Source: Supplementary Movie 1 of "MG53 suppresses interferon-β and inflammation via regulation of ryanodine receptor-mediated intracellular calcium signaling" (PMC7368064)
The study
The authors ask whether MG53 (TRIM72), a TRIM protein known for cell membrane repair in muscle, has a role in macrophages, in the innate response to virus infection and in calcium signalling. They use the human monocytic line THP1, carrying either a control shRNA (sh-control) or an shRNA against MG53 (sh-MG53).

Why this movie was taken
It belongs to the live calcium recordings that compare sh-control and sh-MG53 THP1 cells. Cells on glass-bottom dishes were loaded with the calcium indicator Fluo-4-AM (green, brighter when cytosolic calcium rises) and imaged on a Zeiss 780 confocal microscope in a balanced salt solution. It is a single panel with one field of many cells. There are two such movies and neither has a detailed caption, so it is unsure whether this one shows sh-control or sh-MG53 cells. Some recordings in this series included ATP or EGTA; whether this one does is not stated. Frame interval and scale are not given, and no clock is printed in the two frames seen.

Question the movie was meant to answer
Does the calcium signal in individual cells change over time, and if so in which cells, how often and with what pattern?

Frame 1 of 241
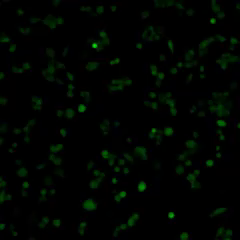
These THP1 cells, a human monocyte-like line, hold cytosolic calcium near 100 nM at rest, as known from other work, by pumping it out across the plasma membrane and into the endoplasmic reticulum. Receptors such as those for ATP can break that rest: IP3 opens release channels in the ER, and the emptied store then calls in calcium from outside through store-operated channels. In some cells ryanodine receptors add to the release. Such transients feed into NF-κB and interferon signalling, which is why the authors ask whether losing MG53, a membrane-repair TRIM protein, changes them. Fluo-4 reports the cytosolic calcium; whether these cells carry the control or the MG53 shRNA is not known.

At the start most cells look quiet, with weak Fluo-4 signal at differing levels, alone or in small clusters. Many are round, while some are elongated or spread, which probably means they have attached and become macrophage-like. A scattered minority is clearly brighter, mostly compact round cells, and their neighbours do not share the signal, so nothing suggests a coordinated response. Those cells may be caught in a calcium rise, but Fluo-4 is not ratiometric: heavier dye loading, a thicker rounded body or a leaky, dying cell would look the same. Only a rise and fall over time can separate these.

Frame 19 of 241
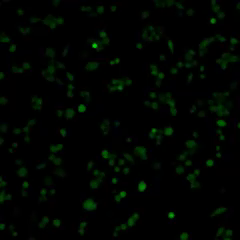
Calcium handling stays at rest in nearly all the cells, with one clear exception in the small central cluster. There, one cell's Fluo-4 signal starts to climb by about frame 7, is halfway up by frame 10 and peaks at frames 15 to 18 at about 1.7 times its starting level; by frame 19 it has just begun to slip. Its neighbours in the cluster change far less, and the rest of the field does not follow. The climb is smooth over some ten frames while the cell stays in place, so a real, cell-autonomous calcium rise is the best reading. ER release through IP3 or ryanodine receptors, perhaps with store-operated entry, would probably explain it, though a small membrane leak would also begin this way. Only the later course can separate these.

The compact bright cells from the start hold almost constant brightness. That weakens the idea that they were caught in brief transients and favours heavier dye loading, thicker rounded bodies or lastingly raised calcium. The lack of a field-wide response gives no sign that a stimulus such as ATP has acted yet.

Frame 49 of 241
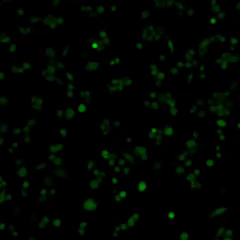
The one active cell in the central cluster has brought its calcium back down. Its Fluo-4 signal falls gradually from the peak at frames 15 to 18, is halfway down by about frame 34 and is back at its frame 1 level by frame 49, while its neighbours never joined in. A quick rise followed by a decay about twice as long is the usual shape of a calcium transient: release channels open for a short time, then SERCA refills the ER and plasma-membrane pumps export the rest. The full return argues against a wound that stays open, although a small tear that quickly resealed could look alike. The movie cannot tell IP3 from ryanodine receptors, and without a frame interval its duration is unknown.

Elsewhere calcium handling stays close to rest. One dim, slightly elongated cell in another part of the field brightens by about a quarter at frames 36 to 39 and stays up; because it changes in steps, compression is a serious alternative. The compact bright cells hold their signal, further favouring stable differences in dye loading, thickness or resting calcium. No shared rise appears, so there is still no sign of a stimulus such as ATP, and spontaneous activity is rare.

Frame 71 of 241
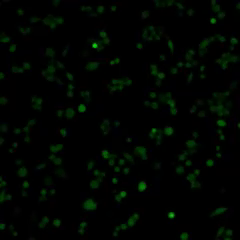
Most THP1 cells keep their cytosolic calcium steady over this interval. The active cell in the central cluster finishes its recovery: its Fluo-4 signal eases down until about frame 57, settles slightly below its frame 1 level and does not rise again. That low floor suggests its calcium may already have been a little raised when recording began. With a single transient and no repeat, it shows no sign of oscillating so far. In the other cells pumping probably balances the small leaks from the ER and across the plasma membrane.

Most compact bright cells hold both signal and shape, but an isolated one brightens slowly, by just under a tenth. This could be a gradual calcium rise, or a rounded, loosely attached cell shifting slightly in focus. A badly ruptured cell would be expected to lose its dye, so rapid lysis is unlikely. Without a shared response, there is still no evidence that ATP has acted. This quiet alone cannot tell control from MG53-depleted cells, because a difference in store release might appear only once the stores are challenged.

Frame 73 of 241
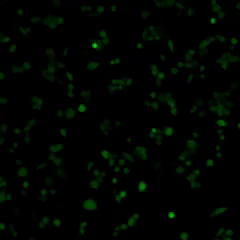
The THP1 cells show no calcium response here. Fluo-4 signal is unchanged from frame 71 to 72, then at frame 73 nearly every cell's outline and fine texture alters slightly at once, with some dim cells fading a little and the typical cell losing a few per cent. Calcium released through ER channels would raise the signal, and would not reshape attached and rounded cells alike in a single frame, so this is almost certainly the video compression redrawing the image. The compact bright cells stay bright, which again fits stable dye loading, thickness or resting calcium in most of them; the isolated one that had been climbing steps up a little further, so its slow gain survives the redraw.

The central-cluster transient is a different kind of change: it rose and fell smoothly over many frames in one cell, with no such field-wide step. Nothing suggests that a stimulus such as ATP has reached the cells.

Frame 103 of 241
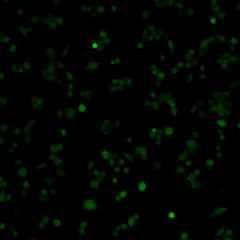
Most THP1 cells keep their calcium at rest through this interval. From frame 73 to 103 no dim attached cell shows a convincing rise and fall, no group of neighbours changes together, and the central-cluster cell does not repeat its transient. The one clear slow change is in the isolated compact bright cell, whose Fluo-4 signal reaches a broad maximum near frame 89, about a quarter above its early level, and stays close to it. Its outline does not broaden or shrink, which favours a slow calcium rise over a change of focus, though a loosely attached round cell rocking in place is not excluded. Elsewhere leak and pumping are probably still in balance, with no ATP-like response visible. EGTA cannot be ruled out the same way, because removing outside calcium from resting cells may barely alter their signal until the stores are emptied.

The typical cell's signal has not declined since the start, which suggests little dye bleaching or export so far, so a later rise or decline should be easier to attribute to calcium. The cells also hold their positions and shapes, which probably means the recording is short relative to their crawling. Small or brief transients could still be hidden by the compression.

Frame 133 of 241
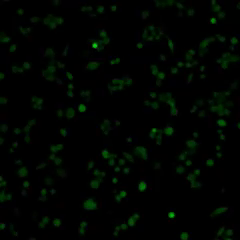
Most THP1 cells still hold their calcium at rest, now past the midpoint of the recording. From frame 103 to 133 the dim cells show no rise and fall beyond small flicker, and the central-cluster cell does not repeat its early transient. Two compact bright cells lose Fluo-4 signal slowly, by about a tenth or a little more. One is the isolated cell that peaked near frame 89, so it is now on the falling side of a slow swing, as pumps slowly clearing a calcium rise would produce. The other belongs to a touching pair and broadens as it dims, so spreading or a loss of focus fits that cell better.

The neighbours of the compact bright cells stay quiet, even where they touch within a cluster. In other work, damaged cells spill ATP, which can raise calcium in nearby cells through P2 receptors; the absence of any spreading response gives no sign of such signalling here, although slow leakage or ATP breakdown could hide it. Frequent or synchronised oscillations look unlikely on the timescale sampled, but without a frame interval, slow ones remain possible.

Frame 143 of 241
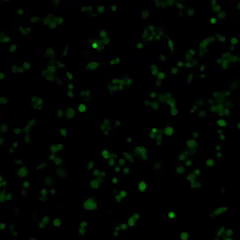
The THP1 cells keep their cytosolic calcium near rest through this short interval. Between frames 133 and 143, Fluo-4 signal in the dim attached cells and the clusters changes little more than the flicker between neighbouring frames, and the isolated compact bright cell only continues its slow fall, by a few per cent. Even a rise lasting only a few frames should have shown here if it were large, so the quiet is not just a brief transient missed between widely spaced views, although small or local ER release could still be lost in the compression.

The differences between cells also persist, with most bright cells staying bright beside dim neighbours. For most of them that again points to stable dye loading, thickness or resting calcium rather than different phases of an oscillation; the isolated cell, with its slow swing, shows that resting level and signal can still drift. There is still no sign of an ATP response, and the quiet does not reveal which shRNA the cells carry.

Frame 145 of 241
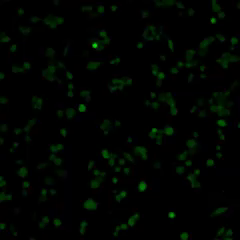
The THP1 cells still show no calcium response. Fluo-4 signal is unchanged from frame 143 to 144, then at frame 145 the texture and edges of cells across the field shift slightly at once, with small gains in some dim cells and losses in others. ATP-driven release would mainly raise the signal, and would not redraw attached and rounded cells together. The same step came at frame 73, exactly 72 frames earlier, so this is almost certainly the video compression refreshing its picture rather than a slow, synchronised oscillation.

The refreshed picture is still informative. Most compact bright cells remain bright and their neighbours dim, so no large, lasting calcium change had built up unseen, and resting leak and pumping probably remain balanced. The isolated bright cell and the dimming cell of the touching pair each drop by a further 10 to 15 per cent in this one frame, which completes slow declines the compression had been holding back. Between refreshes, then, slow drifts of this size can be understated, and small or brief ER release could be hidden. A large transient should not be: the early one in the central cluster ran its whole course between refreshes.

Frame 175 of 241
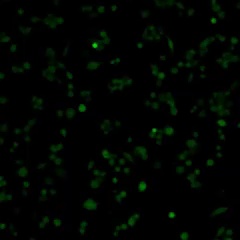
Nearly all the THP1 cells remain at calcium rest from frame 145 to 175, with no transient in any cell. The exception is slow: a small, compact bright cell beside a larger round one starts a steady climb in Fluo-4 signal, up by about 15 per cent by frame 175, without its neighbours following. Its outline stays the same size, so a gradual rise in calcium is possible, from more leak or entry than its pumps clear, though slow rounding up or a focus shift cannot be excluded. The dim attached cells and clusters stay close to their earlier levels. A few clusters look slightly better divided into separate cells, but their overall signal does not climb, so this is probably compression restoring detail after the refresh at frame 145 rather than local ER release.

In other work, THP1 cells carry functional P2Y2 receptors (PMC4170906), and ATP rapidly raises the mean calcium signal of whole THP1 populations, strongly in monocytes and less in macrophage-like cells (PMC5713231). Nearly three-quarters of the way through, the absence of such a rise probably means that ATP has not been added, although cells that cannot respond would look the same. The quiet therefore tests neither stimulated store release nor store-operated entry.

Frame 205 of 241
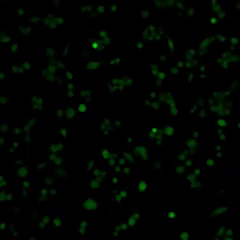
The THP1 cells remain near calcium rest. From frame 175 to 205 no dim cell, cluster or elongated attached cell shows a convincing rise and fall. The small compact bright cell that began to climb after frame 145 goes on climbing, by just under a tenth more, while the larger round cell beside it stays level. Slight sharpening or softening inside a few clusters brings no net gain in signal, so it is probably compression rather than ER release.

A steady climb confined to one cell could be slow calcium loading, for example through a small unsealed leak or weak pumping, but the gain is modest and rounding or focus would look similar. No dim cell climbs steadily, which fits largely intact membranes; with no visible injury, MG53's repair role is not tested. If MG53 normally restrains store release, its loss might be expected to add spontaneous transients. Only one large, smooth transient has appeared so far, the early one in the central cluster, so such release is rare in these cells, but control cells may differ little at rest and their identity remains open.

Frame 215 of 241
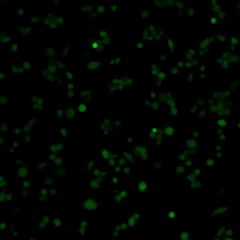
The THP1 cells stay at calcium rest. Between frames 205 and 215 Fluo-4 signal changes little beyond the flicker between neighbouring frames, whether in compact bright cells, elongated attached cells or clusters.

Fluo-4's nominal dissociation constant for calcium is 345 nM, and values measured for the esterase-cleaved dye, closer to those found in cells, can exceed 1 micromolar (PMC5072694). Either way, at a resting level near 100 nM most of the dye is still free. A receptor-driven rise to several hundred nanomolar should therefore brighten a dim cell two- to fourfold, enough to survive this compression if it lasted. What remains possible is small release near the ER, which the dye itself may partly blunt by buffering calcium. With little of the recording left, the cells still give no sign of an ATP response, and the quiet does not separate control from MG53-depleted cells.

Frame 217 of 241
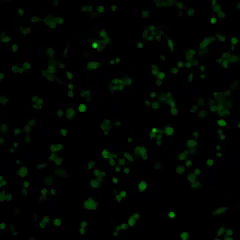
The THP1 cells remain at calcium rest. Fluo-4 signal is unchanged from frame 215 to 216, and at frame 217 edges and texture in cells across the field shift slightly at once, with some dim cells and clusters softening and no general gain. This comes 72 frames after the last such step, as predicted for a compression refresh, so it is not synchronised ER release.

The refreshed picture again shows the compact bright cells bright beside dim neighbours, so no large, lasting calcium rise had gone unseen. The small bright cell that had been climbing keeps its gain through the refresh, so that slow rise was not an artefact of detail carried forward. For most of the other bright cells, stable dye loading, thickness or resting calcium still explains the difference best, with leak and pumping probably balanced.

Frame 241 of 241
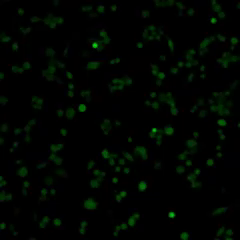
Nearly all the THP1 cells end the recording at calcium rest, with no transient from frame 217 to 241. The isolated compact bright cell, which had swung up and back down earlier, brightens again by about a fifth, faster near the end. That second slow rise at a constant outline is the nearest thing to a repeat in the movie, but it is unfinished, and a loosely attached cell shifting in focus could also produce it. Some elongated cells look crisper, probably because compression is restoring detail.

Across the whole movie, then, calcium does change in individual cells, but rarely. One central-cluster cell made a single clear transient early on, its neighbours did not join and it did not repeat. A few compact bright cells drifted slowly, and the rest kept stable differences that most likely reflect dye loading, thickness or resting calcium. No shared response suggests that ATP acted. The companion recording, with the same compression refreshes, shows many cells flashing and a good number repeating, so activity of that kind would have been seen here. Other work describes MG53 in macrophages as regulating ryanodine receptor calcium signalling (PMC12497760), so this quieter movie is probably sh-control, but no label confirms it.

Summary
THP1 cells keep resting cytosolic calcium low, as known from other work, by pumping it into the ER and out across the plasma membrane. Receptor-driven IP3 or ryanodine receptors can open the ER store, and emptied stores then draw in outside calcium. Fluo-4 would report either step as a brighter cell.

In this movie nearly all cells stayed close to rest. At frame 1 most were dim, while a minority of mostly compact, round cells was bright. One central-cluster cell made a clear transient: it began to climb by about frame 7, peaked at frames 15 to 18 at about 1.7 times its starting level and nearly twice its later floor, was halfway down by about frame 34 and was back at its starting level by frame 49. Its neighbours did not join. A few compact bright cells drifted slowly by roughly 20 to 45 per cent. The typical cell did not fade, so bleaching was small. Field-wide texture steps at frames 73, 145 and 217 recur every 72 frames and are almost certainly compression refreshes. Frame interval is unknown, so these times cannot be converted to seconds.

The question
Yes, calcium changes in individual cells, but rarely and without coordination. Of about 150 cells, one showed a large, smooth rise and fall, once; a second, dim cell brightened by about a quarter at frames 36 to 39 and faded by frame 73, in steps that compression could explain. No regular pattern or frequency can be given. An isolated compact bright cell swung up to about frame 89, down by frame 145 and up again at the end, too slowly and incompletely to call an oscillation. Small, local or brief release could be lost in the compression. Nothing suggests an ATP response; EGTA cannot be judged from resting cells.

The companion recording, of equal frame number and with the same refreshes, shows transients in about 3 cells in 10, many repeating. That shows the compression does not hide such activity, so the quiet here is real. Other work describes MG53 in macrophages as regulating ryanodine receptor calcium signalling (PMC12497760); if losing it loosens store release, this movie is probably sh-control and its companion sh-MG53. Neither file is labelled, and a different solution or stimulus could also explain the contrast.

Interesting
First, the single transient stayed in one cell although others lie against it. Release that is private to one cell, without spread through ATP or gap junctions, would fit, but one event is thin evidence and contact is not proven. If resting calcium was near 100 nM, a doubling of Fluo-4 signal suggests a peak of only some 200 to 300 nM, which is a guess. Uncaging calcium or ATP at one cell would test spread; blocking ryanodine or IP3 receptors would test the source.

Second, most compact bright cells hold their signal, yet the isolated one and a small one beside a larger round cell change slowly at constant outline; the small one gains about 40 per cent from frame 145 on. Slow calcium loading or rocking of a loosely attached cell could do this. A ratiometric dye with a viability stain would separate these.

Third, one dim cell near the edge of the field shifts by about a third of its length, mainly between frames 143 and 241, while its neighbours move much less; it becomes rounder, not longer. It may be crawling, detaching or pushed by fluid. I am fairly sure of the movement, not its cause. Longer transmitted-light tracking, with actin blocked, would test this.

